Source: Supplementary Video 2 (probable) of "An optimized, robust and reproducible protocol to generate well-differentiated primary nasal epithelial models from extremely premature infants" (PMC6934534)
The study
The authors collect human nasal epithelial cells by brushing from extremely premature infants at term-corrected age and from healthy adults, expand and freeze them, then grow them on porous inserts at an air-liquid interface and examine the structure and function of the cultures.

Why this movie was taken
It is probably part of the functional test of cilia. Cultures were suspended in medium, placed in glass chamber slides and filmed at 37 °C by high-speed video microscopy. The image is one greyscale panel of transmitted light, with no fluorescent marker or label. The methods give a recording rate of 300 frames per second; whether the file keeps every frame is not stated. No clock or scale bar is printed. Whether the donor is an adult or a preterm infant is not stated.

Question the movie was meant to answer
Do cilia on the cultured cells move and, if so, with what pattern and frequency?

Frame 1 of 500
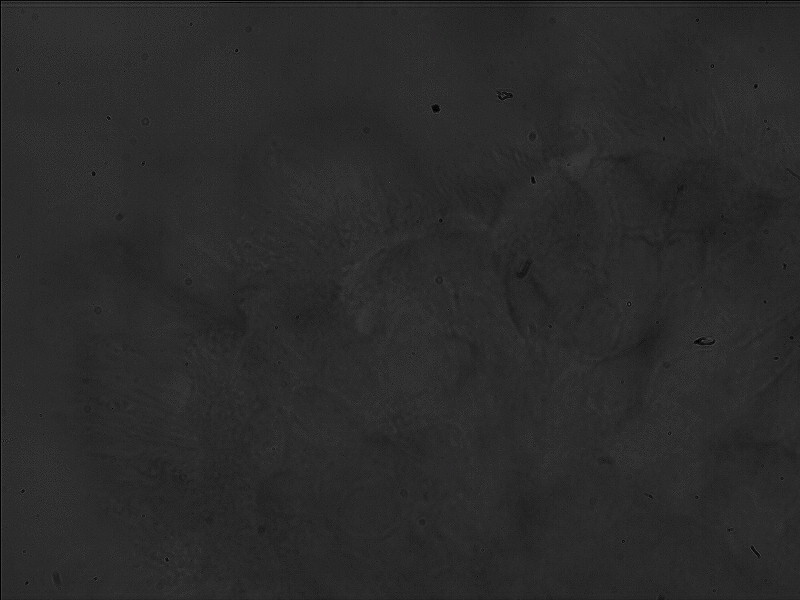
The system is a fragment of human nasal epithelium, grown at an air-liquid interface until some cells became multiciliated, then suspended in medium. A mature airway multiciliated cell typically carries a couple of hundred motile cilia, each about 6–7 µm long and anchored by a basal body. Inside each cilium, axonemal dynein motors use ATP to slide neighbouring microtubule doublets, and the structures linking the doublets turn that sliding into bending: a stiff, fast power stroke, then a curved recovery stroke. In the nose, neighbouring cilia beat slightly out of phase, and these metachronal waves push mucus along. The recording tests whether cultured cells have built this machinery in working form, and how fast and in what pattern it beats, typically around 10 Hz near body temperature.

Here the cells remain joined in a clump, with rounded, bulging cell outlines in its interior. Fine, roughly parallel striations fringe its margin where apical surfaces probably face the medium; their length and grouping suggest ciliary tufts, so differentiation has probably reached ciliogenesis. The unstained cilia show only by weak refractive contrast, and overlapping cells blur many of them. One frame freezes any stroke, so whether these cilia are beating remains open.

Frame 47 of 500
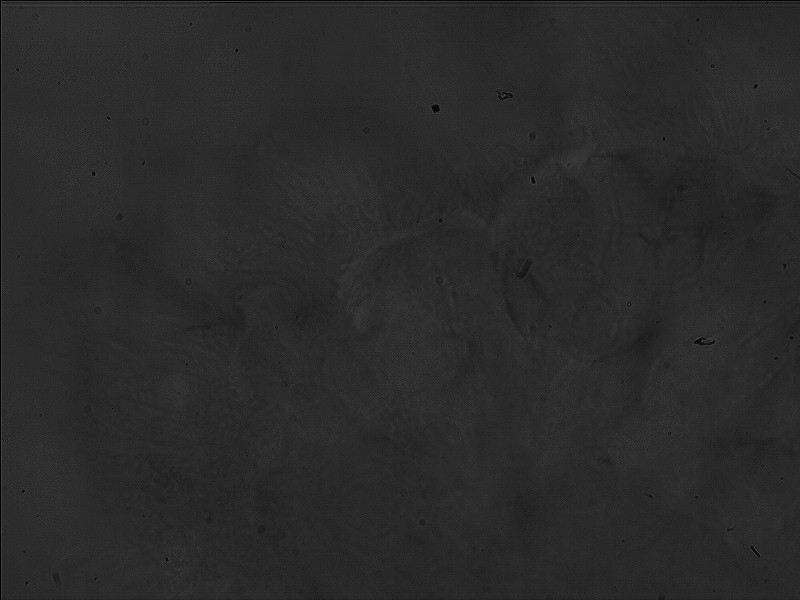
The cilia are moving, which settles the question left open at the first frame: at least some of these cultured cells have assembled working axonemes. The clearest cilia stand on the crest of the rounded cell beside the central one. From about frame 9 their shafts swing over toward the central cell, lean furthest near frames 25–29, and by frames 41–45 have come back. Along the margin above the central cell, the tuft also shifts between mottled and streaked textures. The cells beneath rock together by less than a tenth of a visible cilium's length, far too little to explain this. Dynein-driven bending is the likely cause; passive swaying in flow from neighbours is less likely but not excluded.

The interval lasts about 0.15 s if all 300 frames per second were kept. The part of the central tuft nearer the rounded cell swings back and forth about every 22 frames, so it completes roughly two beats at 13–14 Hz. The crest cilia do not quite finish one. Different tufts may therefore already be beating at different rates. Metachronal coordination cannot be read, because overlapping cilia merge.

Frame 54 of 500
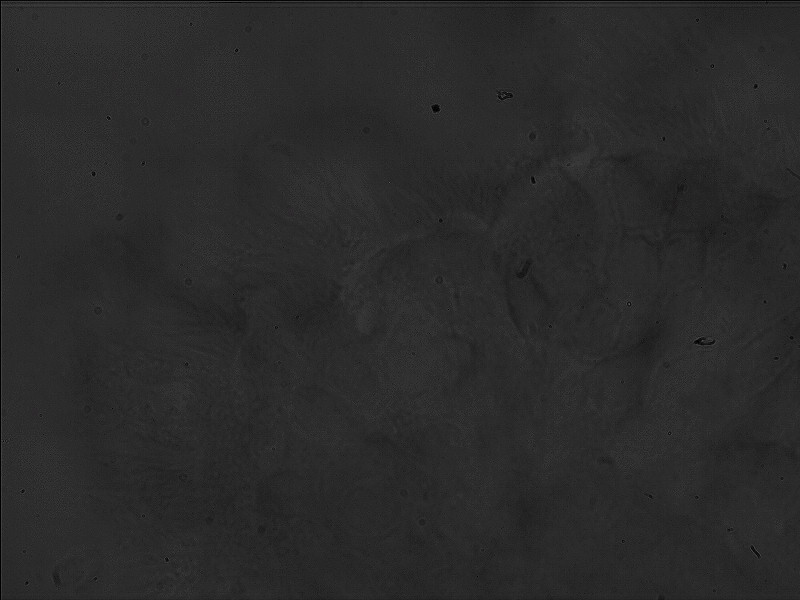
The cilia keep bending, and the sheet that anchors them rocks slightly with them. This interval is about 23 ms if every recorded frame was kept, roughly a third of a beat for the faster cilia and less for the slower ones. Above the central bulging cell, the tuft loses some of its grainy texture and fades into softer, differently angled striations. On the crest of the rounded cell, the cilia shorten into a dark, dotted patch. Along the far left flank, a dark mottled patch gives way to faint streaks. Cilia pointing toward the viewer should look dotted and those lying over should look streaked, so this probably reflects bending, though movement through the focal plane could contribute.

The central and rounded cells and the branching border between cells shift together, by well under a tenth of a cilium's length. Because they keep their spacing, intact junctions and cortical cytoskeleton probably hold the sheet together as a nearly rigid base. On an unattached fragment, ciliary thrust could push both the fluid and this base. Separate tufts are active together, but this short stretch cannot show whether they are coordinated, nor refine the frequency.

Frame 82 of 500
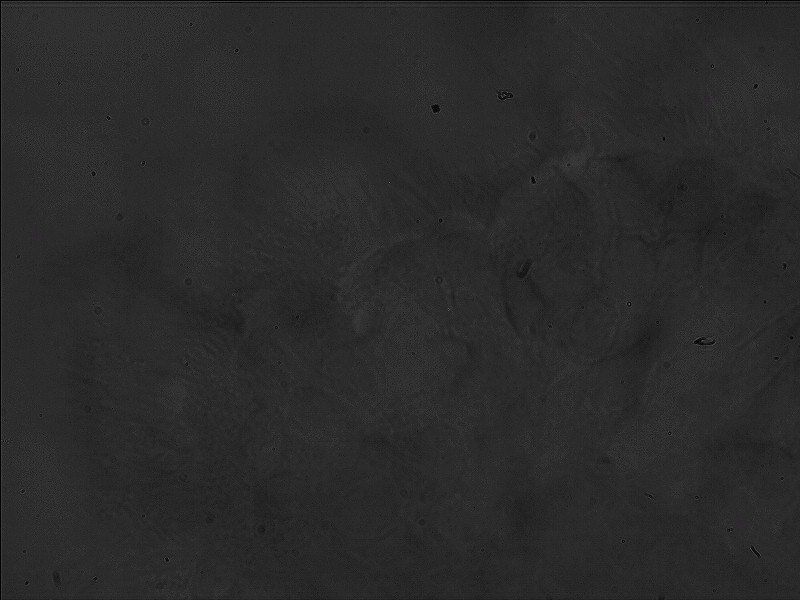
The tufts repeat their poses at different intervals, so neighbouring cilia probably beat at different rates. In the central tuft, cilia on the side facing the rounded cell have swung back and forth about every 22 frames since the start, or 13–14 Hz if all frames were kept. The cilia at the central cell's shoulder are slower: their grainy pose, seen near frame 37, returns near frames 80–85, about 44 frames later, or close to 7 Hz. On the crest of the rounded cell, the dotted shafts rise upright near frame 69 and lean toward the central cell by frame 82, the pose they held some 58 frames earlier, giving about 5 Hz. Such repeated poses favour dynein-driven beating over random swaying. Finding grain and streaks side by side need not mean a metachronal wave, since unequal rates also put neighbours out of step, and no travelling wave can be followed.

The central and rounded cells and the branching border shift together toward the central cell's side by almost a tenth of a cilium's length, and the border softens. Ciliary thrust probably reacts back on this unattached fragment and rocks it; fluid flow could also contribute.

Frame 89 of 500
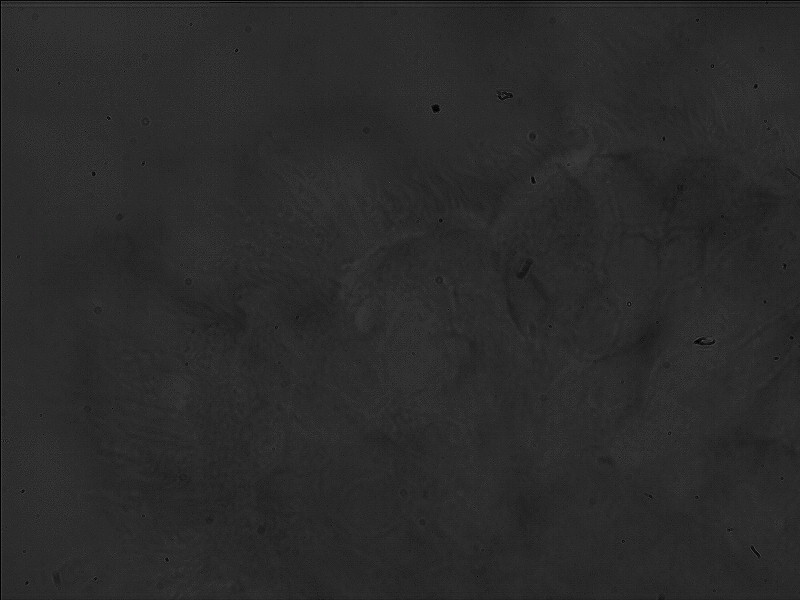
The cilia flanking the central cell bend from one part of their stroke into the next within about 23 ms, if every frame was kept. Beside the dark notch between tufts, a comb of short, dotted marks blurs over several frames until a smooth, curved sweep replaces it. The grainy cilia at the central cell's shoulder also give way to longer, softer streaks, and on the far flank the streaks lengthen and align. Shafts that pointed toward the viewer probably now lie flatter, though this view cannot tell power from recovery stroke.

The shoulder cilia made a similar change from grain to streaks about 44 frames earlier. A repeated transition is better evidence of rhythm than a repeated pose and supports about 7 Hz for these cilia, while those on either side of the notch have been repeating every 19–22 frames, or about 14–15 Hz.

The branching cell border, softened at the last note, looks crisper again, and it moves back away from the central cell with its neighbours. That favours a reversible rocking of the fragment under ciliary thrust over steady drift, but fluid flow could do the same.

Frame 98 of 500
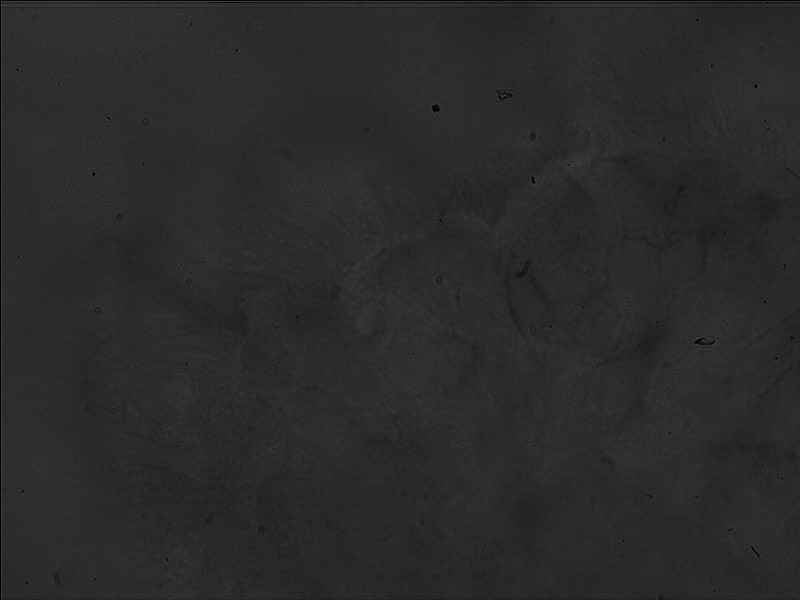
The ciliated cells continue their strokes over about 30 ms, if every frame was kept: nearly half a beat for the fastest cilia beside the notch, about a fifth for the slow shoulder cilia. On the far flank, the cilia lose the long, aligned streaks seen at the last note and become darker and mottled. This reverses the mottled-to-streaked change seen around frame 54, so these shafts probably bend back toward the viewer's line of sight, as a cyclic stroke requires. Meanwhile the cilia beside the notch go from a distinct, curved comb to fainter, shorter streaks, and the central tuft turns softer. The tufts are therefore changing pose together, but not in the same sense; they differ in phase at this moment, partly because their rates differ, and this does not show a travelling wave.

The bulging cells and the branching border shift together away from the ciliated margin by well under a tenth of a cilium's length, while their folds change in clarity. Rocking or tilting of the whole fragment explains both, and active cell shape change is not shown.

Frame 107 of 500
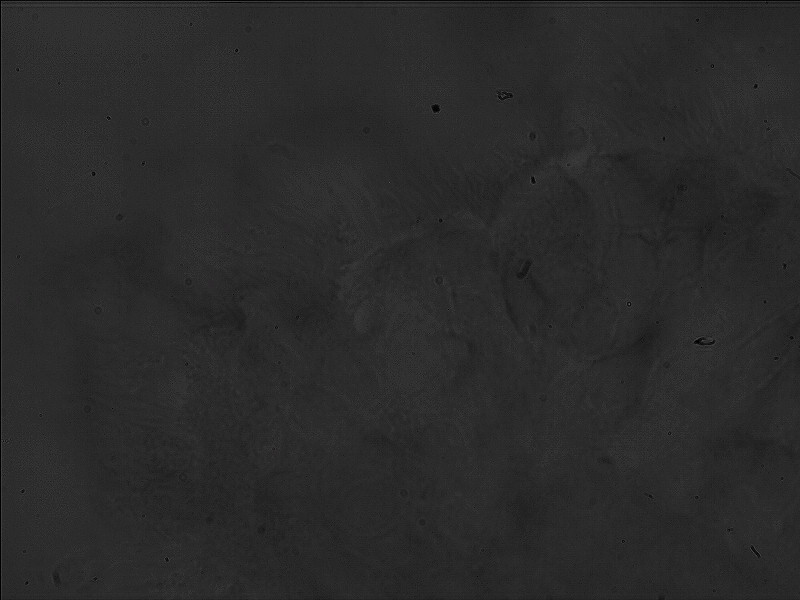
The ciliated fragment rocks back while its cilia keep beating, which supports the idea that ciliary thrust reacts back on the unanchored cells. Over about 30 ms, if every frame was kept, the rounded cell, the central cell and the branching border move in the same direction, toward the central cell and the ciliated margin, undoing most of the shift at the last note. Because these outlines move almost as one body, the junctions are probably carrying the force across the sheet. The rounded cell's lower edge also sharpens, so slight tilting through focus is likely. Fluid flow could do the same, and nothing here requires the cell to contract.

Between the central and rounded cells, the faint, slanted cilia become a comb of short, nearly upright shafts. At the central cell's shoulder, some grain returns among the streaks, but this is weaker than the full grainy pose near frame 82, so it probably marks an intermediate part of the stroke and cannot be timed as one beat.

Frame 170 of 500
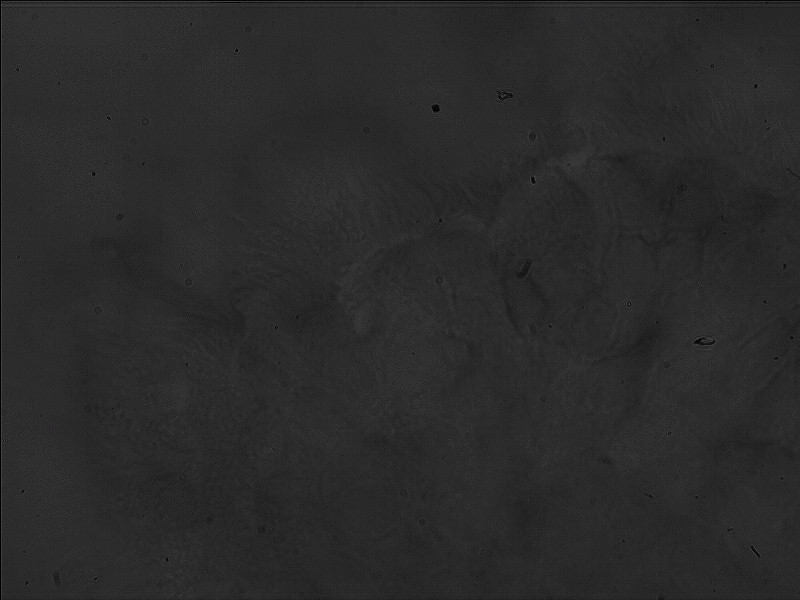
The ciliated cells repeat whole sequences of poses, stronger evidence of rhythmic, dynein-driven beating than a single recurring pose. Over about 0.21 s, if every frame was kept, cilia on the far flank and on the side of the central tuft facing the rounded cell return to a pose about every 22 frames, close to 14 Hz, so they complete nearly three beats. Those between the central and rounded cells fade and re-form their comb every 24–28 frames, or 11–13 Hz. The shoulder cilia and the adjoining part of the central tuft take about 44 frames, near 7 Hz, turning grainy near frame 125 and again near 170. The tuft on the rounded cell's crest is slowest, with one cycle in about 58 frames, near 5 Hz.

Tufts side by side on one fragment, in the same medium, therefore do not share a beat rate. Differences in cilium length, maturity or load could cause this; none can be measured here. The phase between such tufts keeps changing, so no travelling wave should be expected across their borders. The fragment rocks around a fairly stable position without drifting away.

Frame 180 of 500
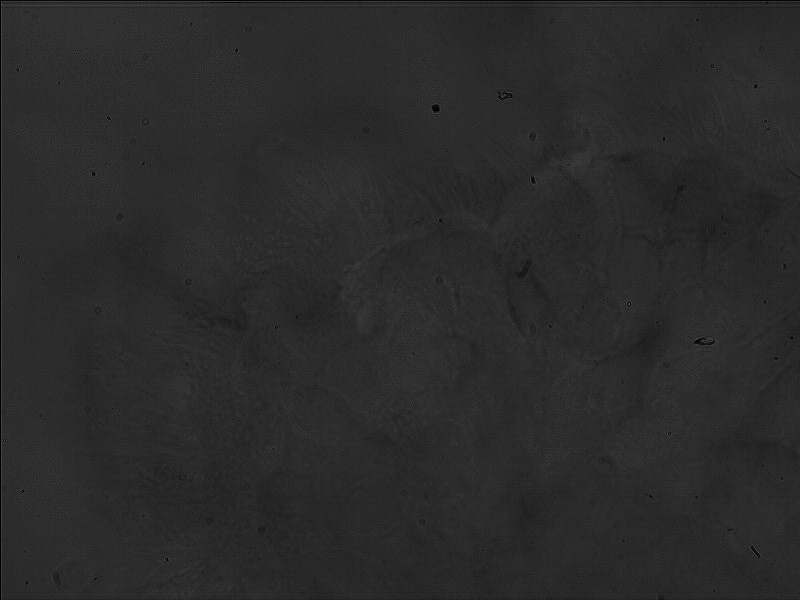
The cilia in neighbouring tufts bend in opposite senses within about 33 ms, if every frame was kept. On the far flank, dotted cilia give way to long, aligned streaks, and the central tuft also goes from grainy to a streaked fan. Between that tuft and the dark notch, the streaked cilia instead break into grain before softening. Shafts are thus probably lying flatter in some patches while turning toward the viewer in the patch between. Metachronal beating would do this, but so would tufts with unequal rates or differently oriented cells, and no wave front can be followed.

At the notch, an indistinct dark patch resolves into a dotted comb, which then merges into a curved sweep, as it did around frames 82–89. That gap of about 90 frames holds about four beats, because the cilia on the notch's outer side repeat every 22 frames.

The cell outlines make one of their larger excursions, moving together away from the central cell by rather less than a tenth of a cilium's length. They keep their spacing, so the fragment rocks as a body.

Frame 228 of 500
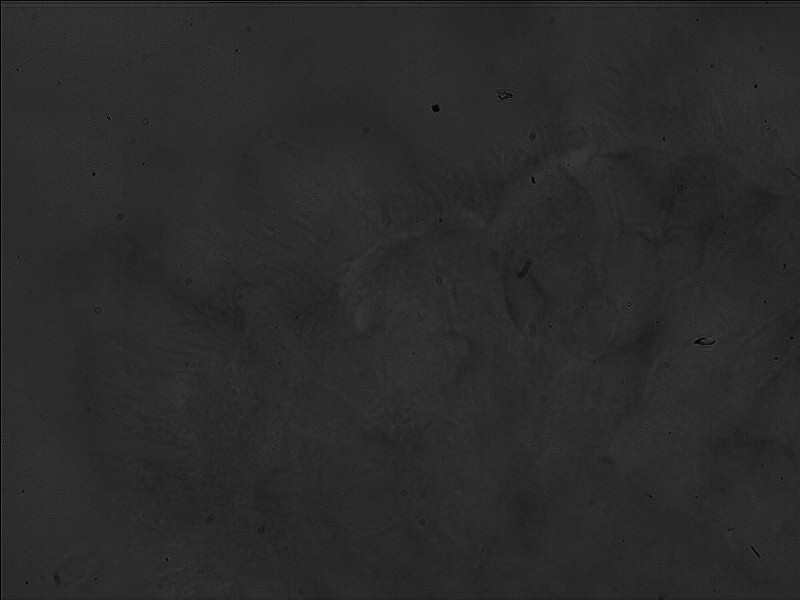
The multiciliated cells complete several beats in about 0.16 s, if every frame was kept, but the number depends on the tuft. The central tuft loses its streaked fan, passes through softer and then grainy poses, and regains a similar fan after about 44 frames on its shoulder side, or one beat at about 7 Hz. Its side facing the rounded cell swings through two beats in that time, about every 22 frames. Between the central and rounded cells, the comb of shafts fades and re-forms about every 22 frames, at 13–14 Hz, although cilia nearer the rounded cell are slower. Each patch keeps its own rate over several beats, as dynein-driven oscillators do, while a travelling wave remains unresolved.

The cells beneath rock through nearly a tenth of a cilium's length along and across the margin and stay around the same average position. The bump on the central cell's flank and the curved fold inside it become clearer, and the branching border changes in sharpness. The fragment is probably tilting slightly through focus under ciliary thrust or fluid flow; blebbing or contraction is not shown.

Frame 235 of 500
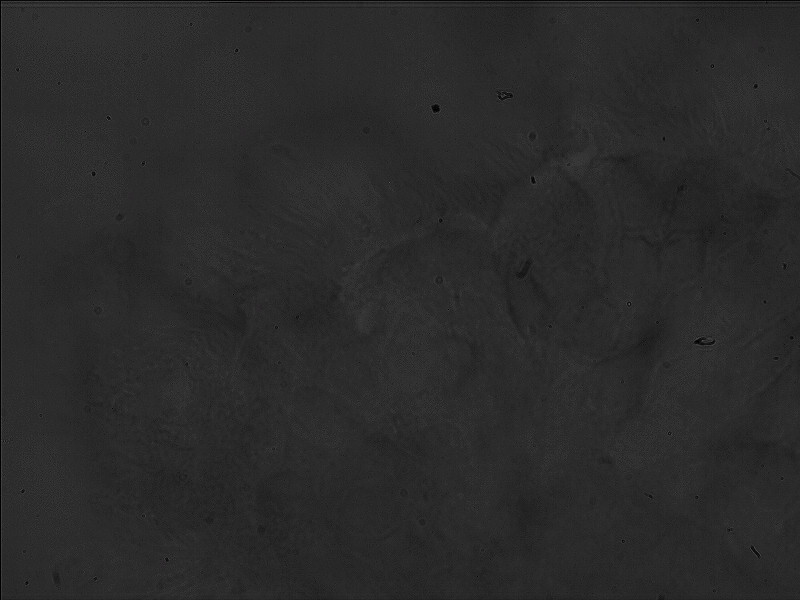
The ciliated cells move through part of a stroke in about 23 ms, if every frame was kept, with neighbouring tufts again changing pose in opposite senses. Between the central and rounded cells, the short, nearly upright shafts tilt over into finer, slanted streaks, and the central tuft draws out into longer streaks. On the far flank, long, aligned cilia instead break into grain, so those shafts probably turn toward the viewer while the others lie flatter. Tufts beating at different rates pass through such opposed poses repeatedly, and differences in cell orientation could add to it.

At the notch, the dotted comb merges into a smooth, curved edge. Cilia on the two sides of the notch keep slightly different time, returning about every 22 frames on its outer side and every 19–20 frames on the side toward the central cell, or about 13.6 and 15.4 Hz. They must drift in and out of step, so this change cannot be timed as one shared beat.

The branching cell border sharpens while the central cell's flank bump softens, and all outlines shift slightly together, consistent with continued rocking and tilting of the fragment.

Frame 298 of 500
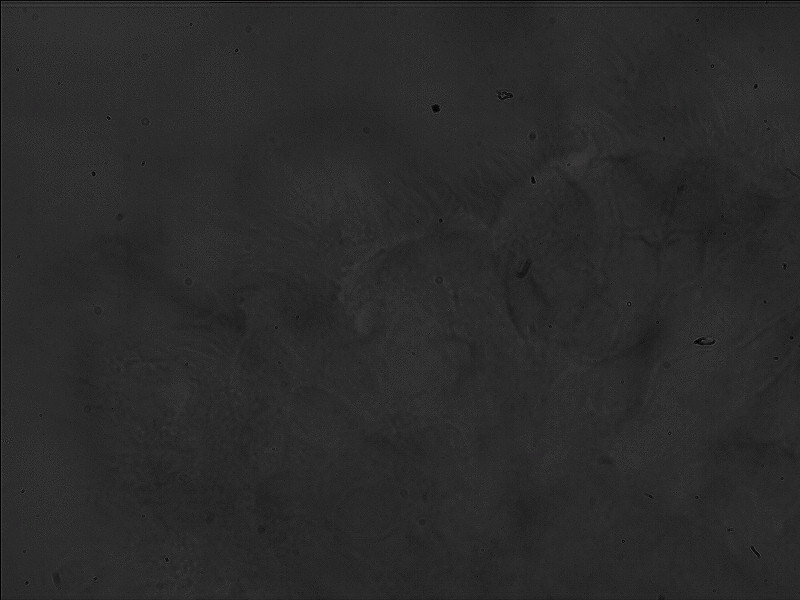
The cilia on the notch's outer side complete about three beats in this roughly 0.21 s stretch, if every frame was kept. Dark shafts spread from the notch around frames 245, 267 and 287, and between those times they fold into a smoother, curved sweep. The far-flank cilia also alternate between grain and streaks at a similar interval, while on the other side of the notch, toward the central cell, the cilia are slightly faster, fitting three beats and starting a fourth.

A return every 20–22 frames corresponds to about 14 Hz, within the 5–17 Hz reported for healthy adult nasal cultures filmed at 37 °C [PMC12193728]. It is a full beat and not half of one: the poses 22 frames apart resemble each other at least as closely as those 44 frames apart, whereas a pose shared by the two strokes would match better after the longer interval.

The anchoring cells rock less along the margin than before but still move back and forth across it. This is far smaller than the sweep of the shafts, so axonemal bending, not fragment movement, best explains the repeated changes. Wave direction remains unresolved.

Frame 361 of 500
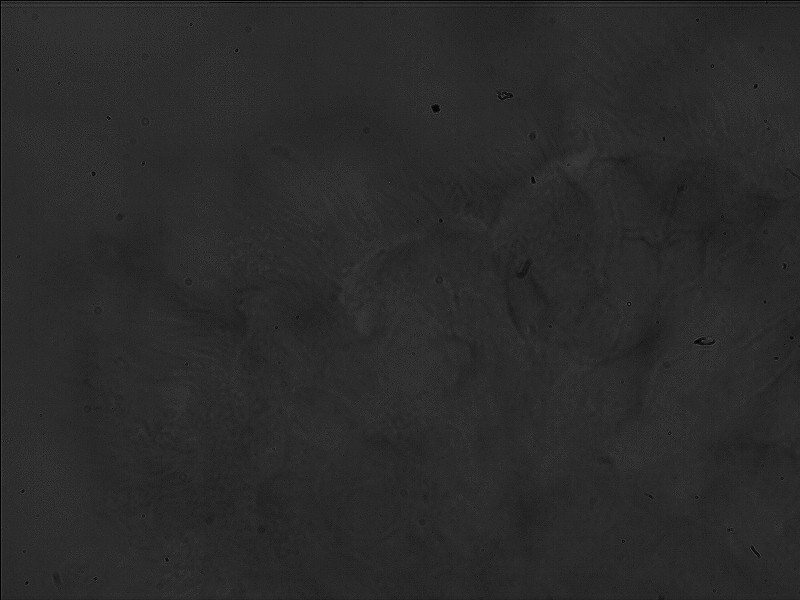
The cilia beside the notch keep a steady rhythm, which strengthens the evidence for dynein-driven beating. On its outer side, their dark, dotted comb returns near frames 309, 329 and 351, with smoother, curved sweeps between. With the earlier combs at 245, 267 and 287, this makes six appearances about 21–22 frames apart, or near 14 Hz if every frame was kept.

Other patches hold their own rates. The cilia at the central cell's shoulder are grainy near frames 309–312 and again near 352–355, about 43 frames later, close to 7 Hz. In the central tuft, cilia on the side facing the rounded cell repeat about every 22 frames, and those in the gap between the two cells about every 23–26. On the rounded cell's crest, shafts lean toward the central cell near frame 312 and only approach that pose again at the end of a 58-frame cycle, about 5 Hz. Each tuft thus beats as its own oscillator, and one frequency for the whole fragment would be misleading. The anchoring cells rock together by well under a tenth of a cilium's length; wave direction remains unresolved.

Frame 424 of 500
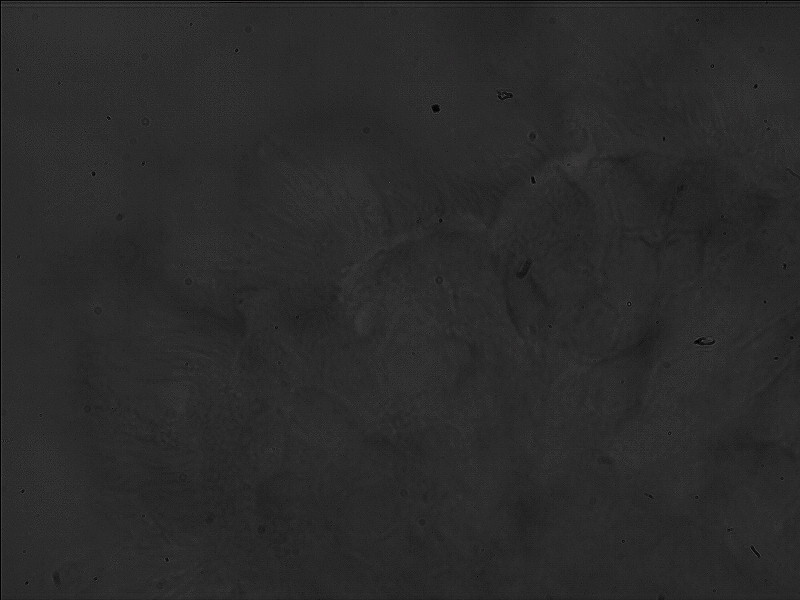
The cilia on the notch's outer side hold their rhythm, and the far-flank cilia keep time with them. The dark notch comb returns near frames 371, 393 and 413, with smoother sweeps between. With the earlier six, that makes nine appearances about 21–22 frames apart, a regularity hard to explain by random swaying and expected of dynein-driven beating. The flank cilia form short, curved or dotted rows when the comb appears, and stretch into long, aligned streaks between. The upper flank has stayed within about a quarter of a beat of the notch since early in the movie, whereas the faster cilia on the notch's inner side have gained more than two whole beats on it. Shared timing might come from hydrodynamic coupling, or from one cell or several matched cells bearing both patches; no travelling wave shows.

The cilia at the central cell's shoulder are slower to repeat: grain near frames 355–361 gives way to curved streaks and returns by frames 393–403, then smooths again. That is about 44 frames, or 7 Hz if every frame was kept, half the rate of the notch and flank cilia. The anchoring cells continue their slight rocking.

